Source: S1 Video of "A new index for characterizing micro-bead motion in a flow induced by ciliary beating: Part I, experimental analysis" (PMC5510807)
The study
The authors brush ciliated cells from the noses of patients with chronic airway infections (cystic fibrosis and primary ciliary dyskinesia ruled out), film the beating cilia at high speed, track micro-beads in the surrounding fluid, and compare the bead motion with a mathematical model.

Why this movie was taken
It is the first of three example bead-tracking movies, showing the third ciliated edge analysed from patient 1. Living cells are in a water-like survival medium without mucus, at room temperature (20–25°C). Brightfield, ×40 objective, no stain; the edge is seen side-on, with the cilia in the focal plane. The added polystyrene beads are 4.5 µm across and serve as flow markers. Single panel. Recordings were made at 358 frames per second, 1,800 frames of 256 × 192 pixels (0.32 µm per pixel, so about 82 × 61 µm); this file is 640 × 480 with 268 frames, and its playback speed and frame sampling are not stated. No clock or scale bar.

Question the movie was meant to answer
How do the cilia along this edge beat, and how, if at all, do beads in the nearby fluid move?

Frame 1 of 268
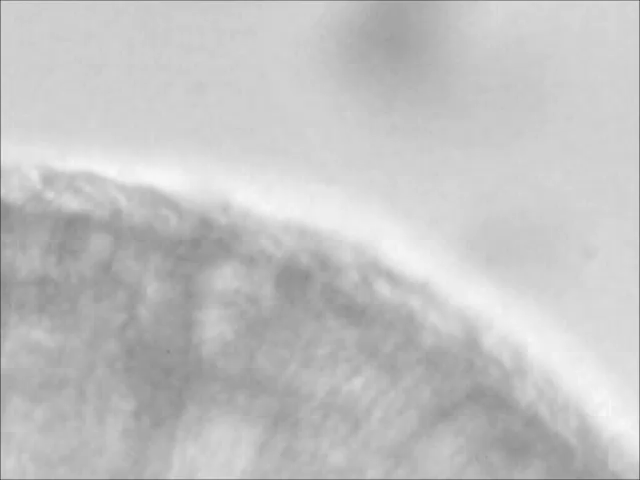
The ciliated edge is a strip of nasal airway epithelium seen in profile, with cell bodies packed below and a carpet of motile cilia facing the medium. A paler, finely streaked layer about 5 µm deep lies between the darker cell bodies and the bright rim, clearest on the flatter stretch of the edge. That depth fits human airway cilia, usually 5–7 µm long, so this layer is probably the ciliary carpet. The rim itself is mostly light refracted at the boundary.

In such cells, each cilium's 9+2 axoneme bends as ATP-driven dynein arms slide neighbouring microtubule doublets. A fast, extended effective stroke and a slower, bent recovery stroke give net push to the fluid, and neighbouring cilia often beat in metachronal waves. At room temperature, beating is typically slower than in the body. With no mucus to carry, the beads test how well this carpet moves a water-like fluid.

The edge looks intact and continuous, and individual cilia blend together, as expected of a dense carpet. No sharply focused bead is evident; the blurred shadow in the fluid could be a defocused bead, a clump or a shed cell. One frame cannot show whether the cilia are beating, in which direction, or whether fluid is flowing.

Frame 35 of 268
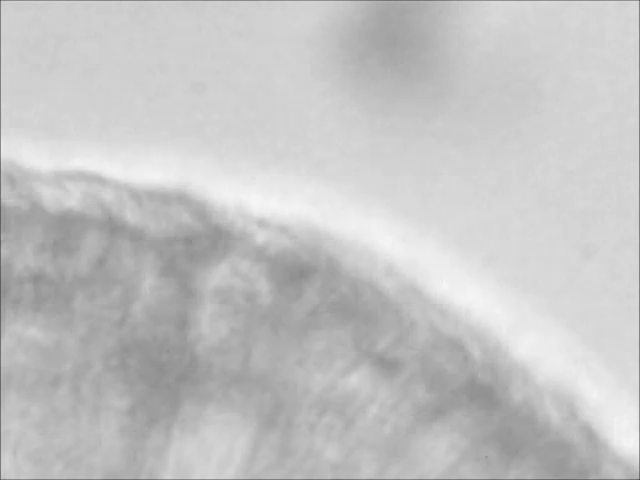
The cilia are beating, and the fluid beside them is moving along the epithelium. The streaked layer changes every movie frame, its tips forming humps and dips in different places, which confirms it as the ciliary carpet. Its posture tends to return every second movie frame, as expected of a regular beat, although sparse sampling could produce that interval. The cell bodies keep their long-term place but rock sideways by up to about 1 µm between successive frames, usually reversing each time. They probably recoil as the cilia push on the fluid, since the large shadow does not rock with them.

Two suspended objects travel from the steep side of the edge toward the flatter side. A defocused one skims within about 10 µm of the carpet at roughly 4 µm per movie frame. A smaller one, a bead or debris, drifts through focus at about 2.5 µm per frame, closing from about 26 to 15 µm off the carpet. Both have gone or faded by the current frame. Their one-way travel suggests net pumping, and the faster inner object fits flow driven from the ciliary surface, although depth may differ and background flow could contribute.

The large shadow stays fixed, so it is probably not a freely drifting bead or cell.

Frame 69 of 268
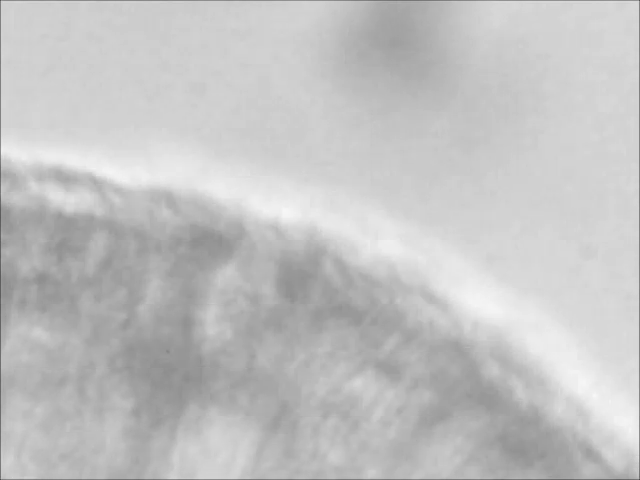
The carpet is still beating, and fluid at several heights beyond it is moving toward the flatter side. A blurred body, possibly an out-of-focus bead, can be followed for about 60 µm around the bend at some 3.6–3.8 µm per movie frame, mostly 9–13 µm out, before it leaves. Two small particles, probably debris because they are smaller than the 4.5 µm beads, move faster close to the tips. One about 2 µm across runs down the steep carpet at nearly 6 µm per frame within 3 µm of the tips, then disappears among the cilia; a fainter one crosses the flatter stretch at about 6 µm per frame. Speed rising toward the carpet is what ciliary pumping predicts and a uniform background current does not, though depth is unknown. A very large, diffuse shadow is also entering the field and drifting the same way.

On the steep side, the ciliary tips briefly gather into two hooked tufts about 15 µm apart, then the outline smooths again. Cilia within each tuft are probably bending together while those between are at another phase, as expected if hydrodynamic coupling organises a metachronal wave. No crest can be followed, so wave direction remains unknown.

The cell bodies continue their small rocking without shifting overall, so the beating surface is held in place but not rigidly still.

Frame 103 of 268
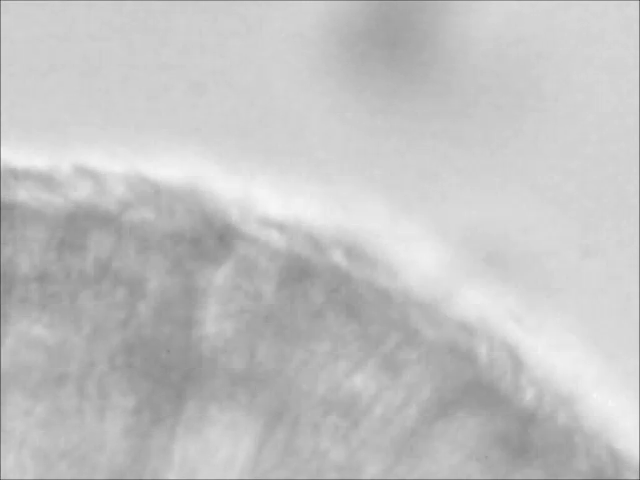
The cilia on the flatter stretch now show their bending and its rhythm clearly. Neighbouring cilia lean together into a dark band about 10 µm long, its free end pointing toward the flatter side over a paler gap. The band loosens into separate streaks and re-forms on every second movie frame through at least five returns, then gives way to shorter arches. Groups of cilia therefore bend together in a repeating cycle while adjacent groups are out of step, strengthening the case for metachronal coordination. The lean matches the transport direction and could be the end of the effective stroke, but a bent recovery posture could look similar. The beat may also be undersampled, so the rate and wave direction stay unknown.

The fluid keeps moving the same way. A blurred object about 12–16 µm out travels to the far end of the flatter stretch at some 3.6 µm per frame, while the large diffuse shadow drifts out of the field. Late on, a faint, defocused body enters off the steep side and moves downstream, joined briefly by a small ring-shaped particle. None can be identified as a bead.

The cell bodies rock by up to about 1 µm from frame to frame, too little to produce postures several micrometres long, so the changing shapes come mainly from ciliary bending.

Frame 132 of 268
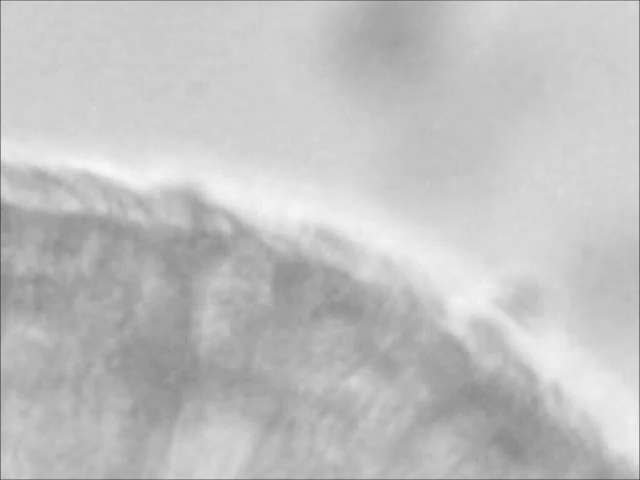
The fluid beside the carpet is still being driven toward the flatter side. An elongated body sweeps past mostly within about 10 µm of the tips, covering about 4.5 µm per movie frame as it comes into focus. Its shape suggests joined beads, debris or a shed cell rather than a single bead. It also turns to lie nearly parallel to the flow, as a long object can in shear.

A more diffuse shadow drifts the same way at only about 2 µm per frame, while its distance from the carpet closes from roughly 30 to 14 µm, partly because the tissue rises beneath its path. Flow that weakens away from the carpet fits ciliary pumping, although the two objects lie at different depths and a background current may still contribute. Two more blurred bodies have arrived beside the steep carpet. One is already at the tips and the other, round and perhaps a defocused bead, is converging on them; a larger, paler shadow follows further out.

On the flatter stretch, the cilia now appear as parallel slanting streaks with tips toward the downstream side, next to a raised hump. Neighbouring groups thus remain out of phase, while the cell bodies keep rocking by up to about 1 µm without net displacement.

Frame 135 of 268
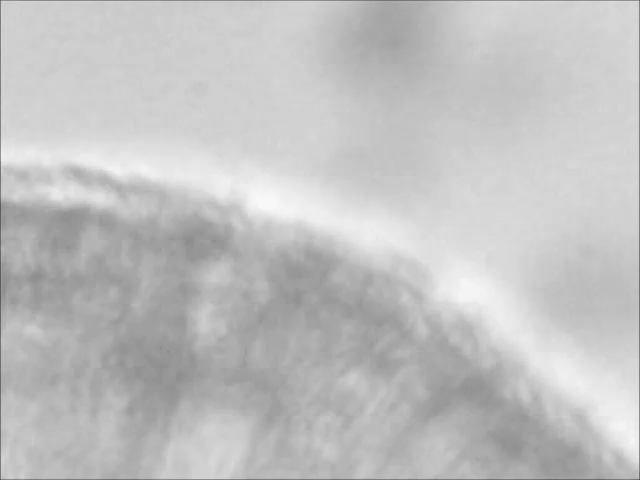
The carpet is cycling through repeatable postures, as expected of a regular, coordinated beat. On the flatter stretch, the hump of raised cilia collapses into a smoother, lower layer, returns in nearly the same place two movie frames later, then flattens again. On the steep side, an arched tuft also drops and partly re-forms. The two regions may be cycling together, probably through hydrodynamic coupling, though the whole tissue is also rocking by up to about 1 µm and could add a shared component. A beat lasting about two movie frames, or a faster beat undersampled by the movie, would look the same, so the true frequency and wave direction stay unknown.

The round, blurred body beside the steep carpet is carried down into the ciliary layer. It advances in steps of about 4–6 µm per frame while closing from about 4 to 1 µm off the tips, so the oval about 4 µm wide that appears there is probably this same body, perhaps a bead, coming into contact. A second body that was already at the tips darkens the cell layer beside it and fades, as if passing above or below the tissue. A larger diffuse shadow remains off the steep side. The transport direction matches earlier passages.

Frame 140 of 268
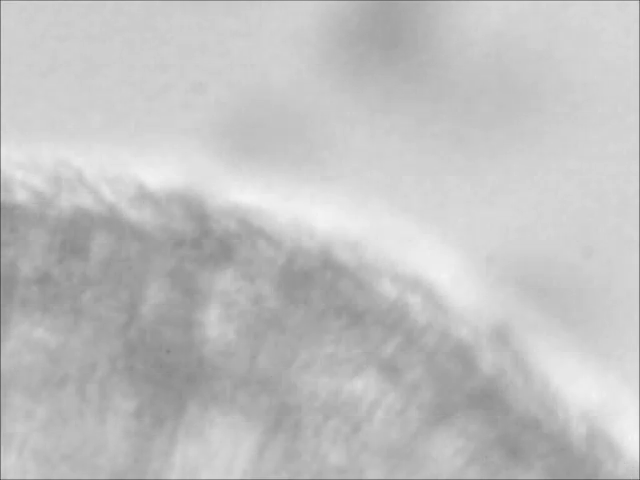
The carpet keeps cycling and pushing fluid toward the flatter side. On the flatter stretch, the cilia alternate between a flattened band over a paler gap and slanting streaks, changing posture each movie frame for at least two more rounds. They end as separate streaks with tips pointing downstream. Successive returns are similar but not identical, so the sampling probably catches slightly different points of the beat. If these cilia beat at about 10 Hz, and one cycle really spans two movie frames, each frame would cover roughly 50 ms; that remains a guess.

A diffuse body, possibly a defocused bead, drifts about 13 µm downstream, some 8–10 µm beyond the tips, becoming more distinct as it goes. Its steady motion over several strokes shows net transport rather than back-and-forth displacement. A fainter shadow off the steep side moves only about 5 µm the same way, so flow probably varies with position or depth. In the current frame, a tuft stands up on the steep side. The cell bodies rock sideways by about 1 µm in alternate directions on successive frames, matching the carpet's alternation; this is probably the tissue recoiling as many cilia push together.

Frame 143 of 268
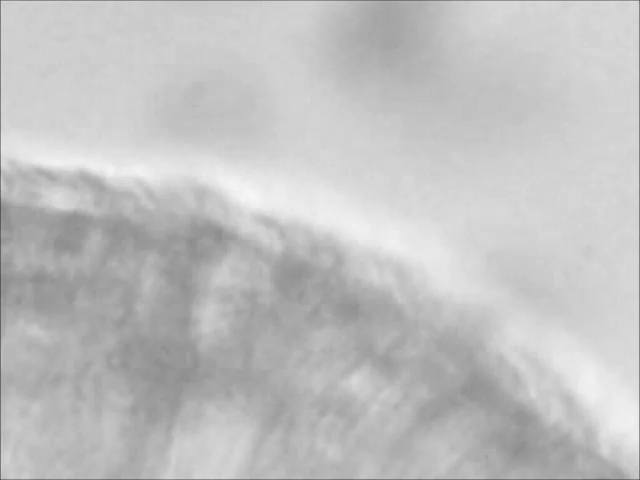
The carpet keeps up its alternating beat, and the fluid it probably drives follows the curve of the epithelium. The same diffuse body, perhaps a defocused bead, advances another 8 µm or so downstream in nearly equal steps of just under 3 µm per movie frame, close to its earlier pace. It stays roughly 10 µm beyond the tips as the surface bends. Such a steady, surface-following path fits near-wall flow averaged over many cilia, although a background current could also follow the tissue's contour.

On the flatter stretch, the cilia go from slanting streaks to a flattened band over a paler gap, back to streaks, and then to a more broken band with small arches. The raised hump beside the band two frames earlier is now lower, with another arch nearer the steep side. Neighbouring groups thus do not return to exactly the same phase relationship, as expected if the coupling is loose or the beat is undersampled. The steep side's tuft also drops and only partly re-forms before flattening again.

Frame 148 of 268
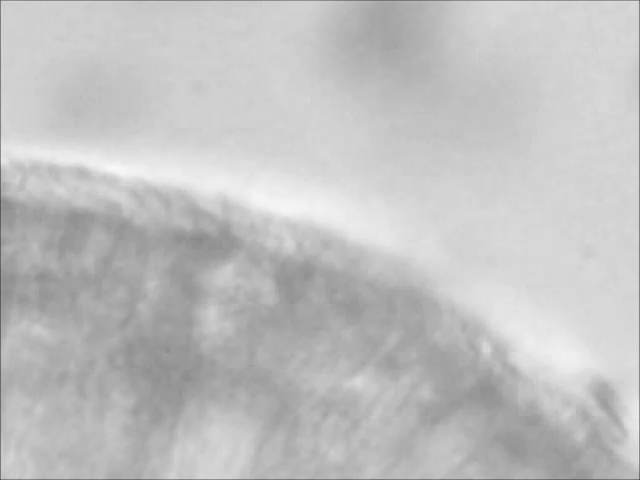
The carpet keeps up steady net transport, and a new particle is now being carried in right at the ciliary tips. The diffuse body, perhaps a defocused bead, travels about 13 µm more toward the flatter side, near 2.7 µm per movie frame and still roughly 9–10 µm out. Its pace has held while the cilia beneath repeatedly changed posture, so the flow at that height is probably smoothed over many strokes. The larger shadow off the steep side has meanwhile moved in toward the bend, and its blur now overlaps the ciliary tips.

On the steep side, an elongated body about 8 µm long enters one movie frame before the end and moves downstream, roughly along the carpet and almost touching it. It could be joined beads, debris or a shed cell. Cilia may be striking it directly, but one step cannot separate that from flow.

On the flatter stretch, cilia still alternate between raised streaks or arches and a flatter layer, though less distinctly late on.

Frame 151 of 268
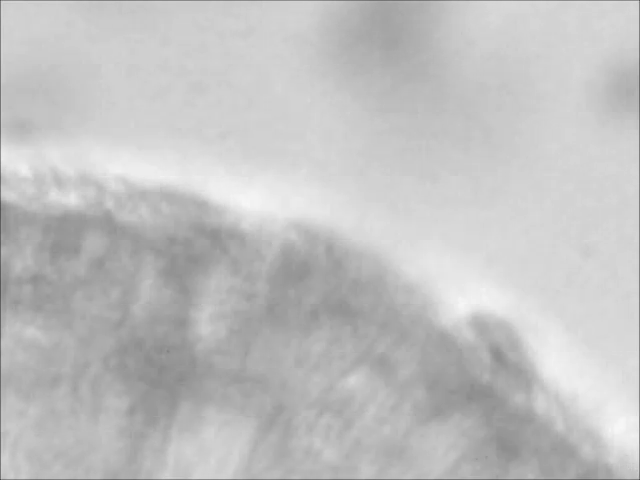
The carpet is carrying the elongated body along at its tips, faster than the fluid farther out. The body moves downstream about 4–5 µm per movie frame, while the diffuse body, perhaps a defocused bead, continues at about 2–3 µm per frame toward the edge of view. That gap fits flow weakening away from the cilia, perhaps with direct ciliary strikes, though depth may also differ. The elongated body breaks up the outline of the tip layer, and the dark hook standing there now lies where its track predicts. The hook is therefore probably the body itself, perhaps with cilia bent around it.

On the flatter stretch, the carpet goes from flattened to humped twice, again repeating about every second movie frame, so the beat goes on as the particle passes. A small dark particle also appears just outside the tips at the far end of this stretch; it may be the round body that sank into the steep carpet earlier, but its path along the tips is hard to follow.

Another defocused object has entered more than 30 µm from the steep carpet and shifts slightly downstream. If ciliary flow reaches that far, it is weak there; background drift is equally possible.

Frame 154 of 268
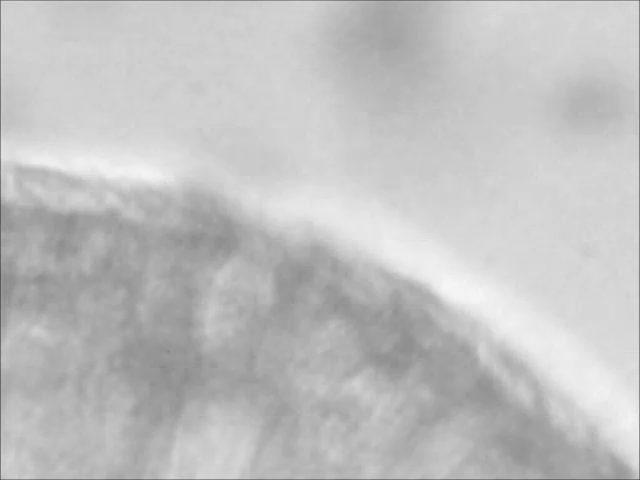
The carpet keeps beating as before, and the elongated body is being carried on past it. The dark hook spreads and sinks as the body slides off the tips, and a blurred dark patch then moves over the cell layer at roughly the same pace. The body is probably passing above or below the tissue, out of focus, so flow in the transport direction is not confined to the focal plane. The steep tips are left with a smoother outline.

On the flatter stretch, the cilia go from raised streaks to a flattened layer, become more broken, then flatten again, still repeating about every second movie frame. The new hump near the bend is probably not cilia alone: the defocused shadow that moved in from the steep side reaches that place, travelling about 6 µm per frame close to the tips.

The object about 30 µm from the steep carpet moves toward the flatter side at roughly 2 µm per movie frame, edging toward the tissue rather than following its slope. That is faster than my "weak" flow suggested. Fluid drawn in by the cilia could do this, but so could a background current. Across the frame-to-frame views the cell bodies rock by nearly 1 µm in alternate directions, in the same rhythm as the carpet.

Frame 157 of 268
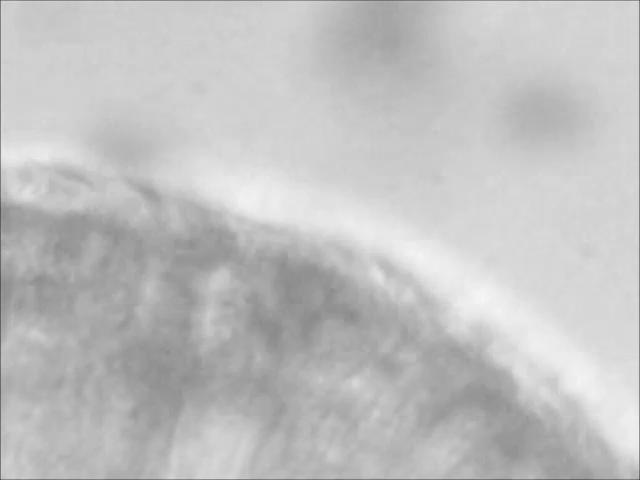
The carpet keeps beating, and fluid close to the ciliary tips is again moving faster than fluid farther out. A blurred body passes the bend and travels toward the flatter side at about 5 µm per movie frame, roughly 4–5 µm beyond the tips. Over the same frames, the defocused object off the steep side advances only about 2 µm per frame while its distance from the carpet closes from about 31 to 26 µm. This restores some support for ciliary pumping that weakens with distance, although depth may differ, and the inward approach fits fluid being drawn toward the carpet.

The near body is the shadow that came in from the steep side and reached the hump near the bend, now darker as it comes closer to focus. It is not the elongated body, which continues separately as a blurred patch over the cell layer.

On the flatter stretch, cilia alternate between a flattened layer and raised arches, ending with two dark, downstream-pointing tufts about 9 µm apart. The steep carpet alternates between smooth and bumpy on the same frames, strengthening the case for a shared beat rate. The cell bodies barely rock over these frames, so this shared alternation is not tissue motion.

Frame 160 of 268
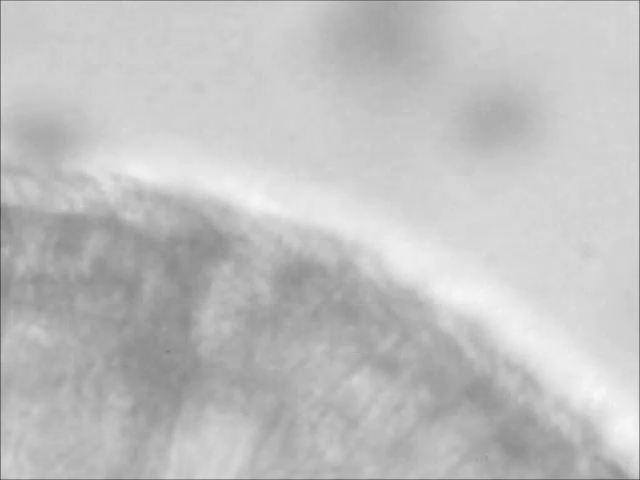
The carpet is still driving fluid toward the flatter side, but the near-to-far speed difference is smaller than in my last note. The blurred body passing over the flatter stretch covers about 11 µm in three nearly equal steps, roughly 3.6 µm per movie frame rather than 5, while staying about 4–5 µm beyond the tips. It may have slowed, or its blur may have inflated the earlier figure. The object off the steep side still drifts at about 2 µm per frame, its distance from the carpet closing by another 4 µm or so. That decline fits ciliary pumping, although unknown depths and a background current remain alternatives. The inward path could also be a straight current meeting a sloping surface.

On the flatter stretch, the two tufts give way to a flattened band, then slanting streaks, then broken arches, without a clear two-frame return. The upper steep carpet still alternates between bumpy and smooth, so the two regions may not stay in step.

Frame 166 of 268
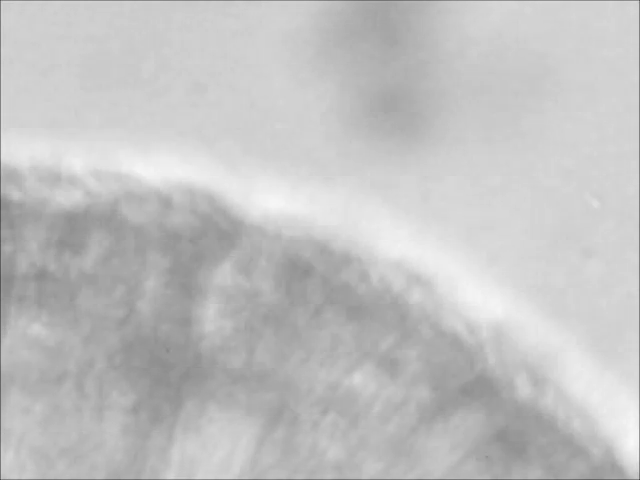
The carpet keeps beating while fluid above it moves toward the flatter side, but the outer object's path no longer supports inward suction. That object, perhaps a defocused bead, travels about 14 µm in an almost straight line, edging outward at the end. Its distance from the carpet shrinks from about 23 to 17 µm mainly because the tissue rises to meet it, so my earlier reading of fluid drawn inward was too strong. It may quicken from about 2 to 3 µm per movie frame as it nears the carpet, as ciliary pumping predicts, but its blur now overlaps the fixed shadow, making the late steps unreliable. The near-tip body has gone downstream out of view.

On the flatter stretch, raised slanting streaks alternate with a flatter layer, so the two-frame return is back after its lapse. The steep carpet passes through an arch, bumps and a smoother outline without matching it, which weakens the case for tight coupling across the bend; undersampling could also hide it.

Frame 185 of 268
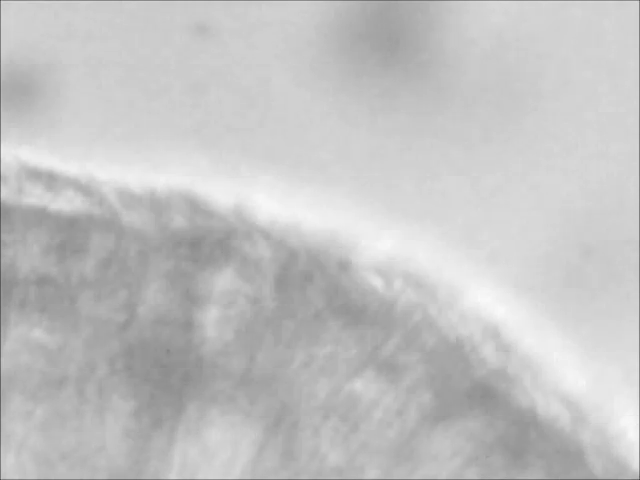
The carpet is still moving fluid toward the flatter side, and the defocused object, perhaps a bead, now clears the fixed shadow and can be followed well. It travels about 45–50 µm at roughly 2.5 µm per movie frame. Its path arcs over the bend, then dips toward the flatter carpet, closing from about 17 to 10 µm. This is inward motion that rising tissue alone does not explain, so some surface-following flow or inward draw is back in play; settling is also possible. It does not clearly speed up as it nears, so the quickening suggested last time was probably blur.

Sharper particles show how speed changes with height. A speck about 2 µm wide, probably debris, comes into focus and covers 37 µm in eight frames, about 4.6 µm each, 10–12 µm out. Another, beyond 20 µm, averages about 2.5 µm per frame. Close to the tips, a blurred body crosses the flatter stretch at nearly 5 µm per frame. This ordering fits pumping that weakens away from the cilia, though the defocused object lags the speck even at a similar height, so depth matters too.

On the flatter stretch, cilia pass repeatedly between broken arches, streaks and a smoother band, returning about every second movie frame, and now form a long downstream-leaning arch over a paler gap. At 12–14 µm, it must be several overlapping cilia bending together.

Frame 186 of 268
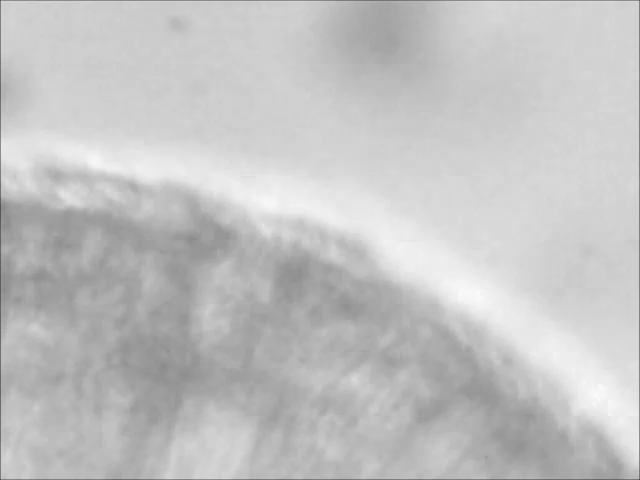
The cilia have moved to a new part of their cycle, with neighbouring groups still out of phase. On the flatter stretch, the long arch's free end now sits about 3 µm back upstream, and the single pale gap beneath it has broken into smaller ones. That could be the start of recovery after a downstream-pointing effective stroke, but a different set of bent cilia could also make it. Near the bend, a low hump about 13 µm long has risen along a contour that was smooth one frame ago, while the steep carpet beyond has smoothed.

The fluid is still moving toward the flatter side. A speck about 2 µm across, probably debris, advances roughly 3.5 µm some 20 µm out, whereas the blurred object nearer the tips moves about 2 µm as it leaves view. One step is a poor measure of speed, because the speck's recent steps range from about 1.7 to 3.5 µm. Over the preceding frames its average, about 2.7 µm, barely exceeds the blurred object's 2.3 or so. Fluid even at that height may be pulsing with the beat. The similar averages at different heights again suggest that the blurred object lies outside the plane of these cilia.

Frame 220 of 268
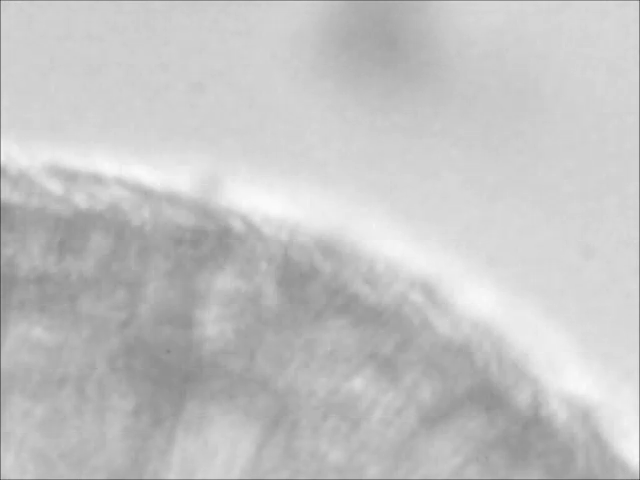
The carpet is still beating in patches and sweeping particles along at its tips. On the flatter stretch, arches and short tufts give way to looser streaks and return about every second movie frame. Now a nearly continuous band runs some 20–25 µm back toward the bend over a paler gap; two frames earlier it was a similar row with a break. No single cilium is that long, so many neighbours must be bent alike with their shafts overlapping. Phase differences along the carpet are probably small here, while the steep side still shows separate humps.

Far from the carpet, a small, sharp particle, probably debris, continues about 20 µm out at roughly 2.6 µm per frame. Close to the tips, transport is more than twice as fast: a blurred body sharpens as it crosses the flatter stretch at about 6 µm per frame and leaves. The faint body about 3 µm wide now just beyond the tips near the bend is another particle on the move, advancing nearly 6 µm per frame over the last three frames rather than standing there like a tuft. It could be a defocused bead or debris. This strong contrast between near and far particles favours pumping by the cilia, though depth is unknown.

The cell bodies keep rocking by up to about 1 µm between frames.

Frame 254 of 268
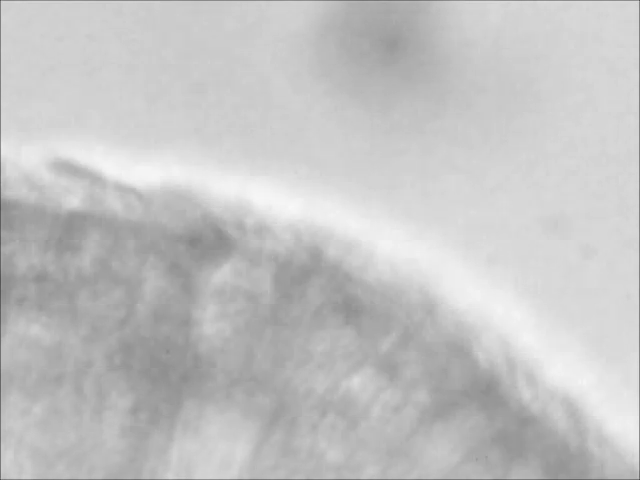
The carpet is still cycling, and the long row of alike cilia recurs rather than simply dispersing. On the flatter stretch, the row breaks into streaks or arches one frame later, re-forms in part or whole on alternate frames for several more returns, then gives way to smaller groups. Now a dark arch about 13 µm long stands over a paler gap, its free end pointing downstream, much like the long arch seen earlier. The same cilia can therefore return to a similar combined posture, probably as a recurring phase of a regular beat. The sampling still cannot give its true rate or wave direction.

The fluid moves faster near the cilia. The faint body at the tips is carried off along the flatter stretch at about 6 µm per movie frame, sharpening into a small round particle before it leaves. A sharp particle about 1.5 µm across then passes within a few micrometres of the tips at a similar pace. A blurred body closing from about 13 to 8 µm off the carpet advances at about 4 µm per frame. A very large, diffuse shadow also drifts downstream. All fit ciliary pumping that weakens with height.

The cell bodies rock sideways by up to 1 µm, usually reversing each frame, without lasting displacement.

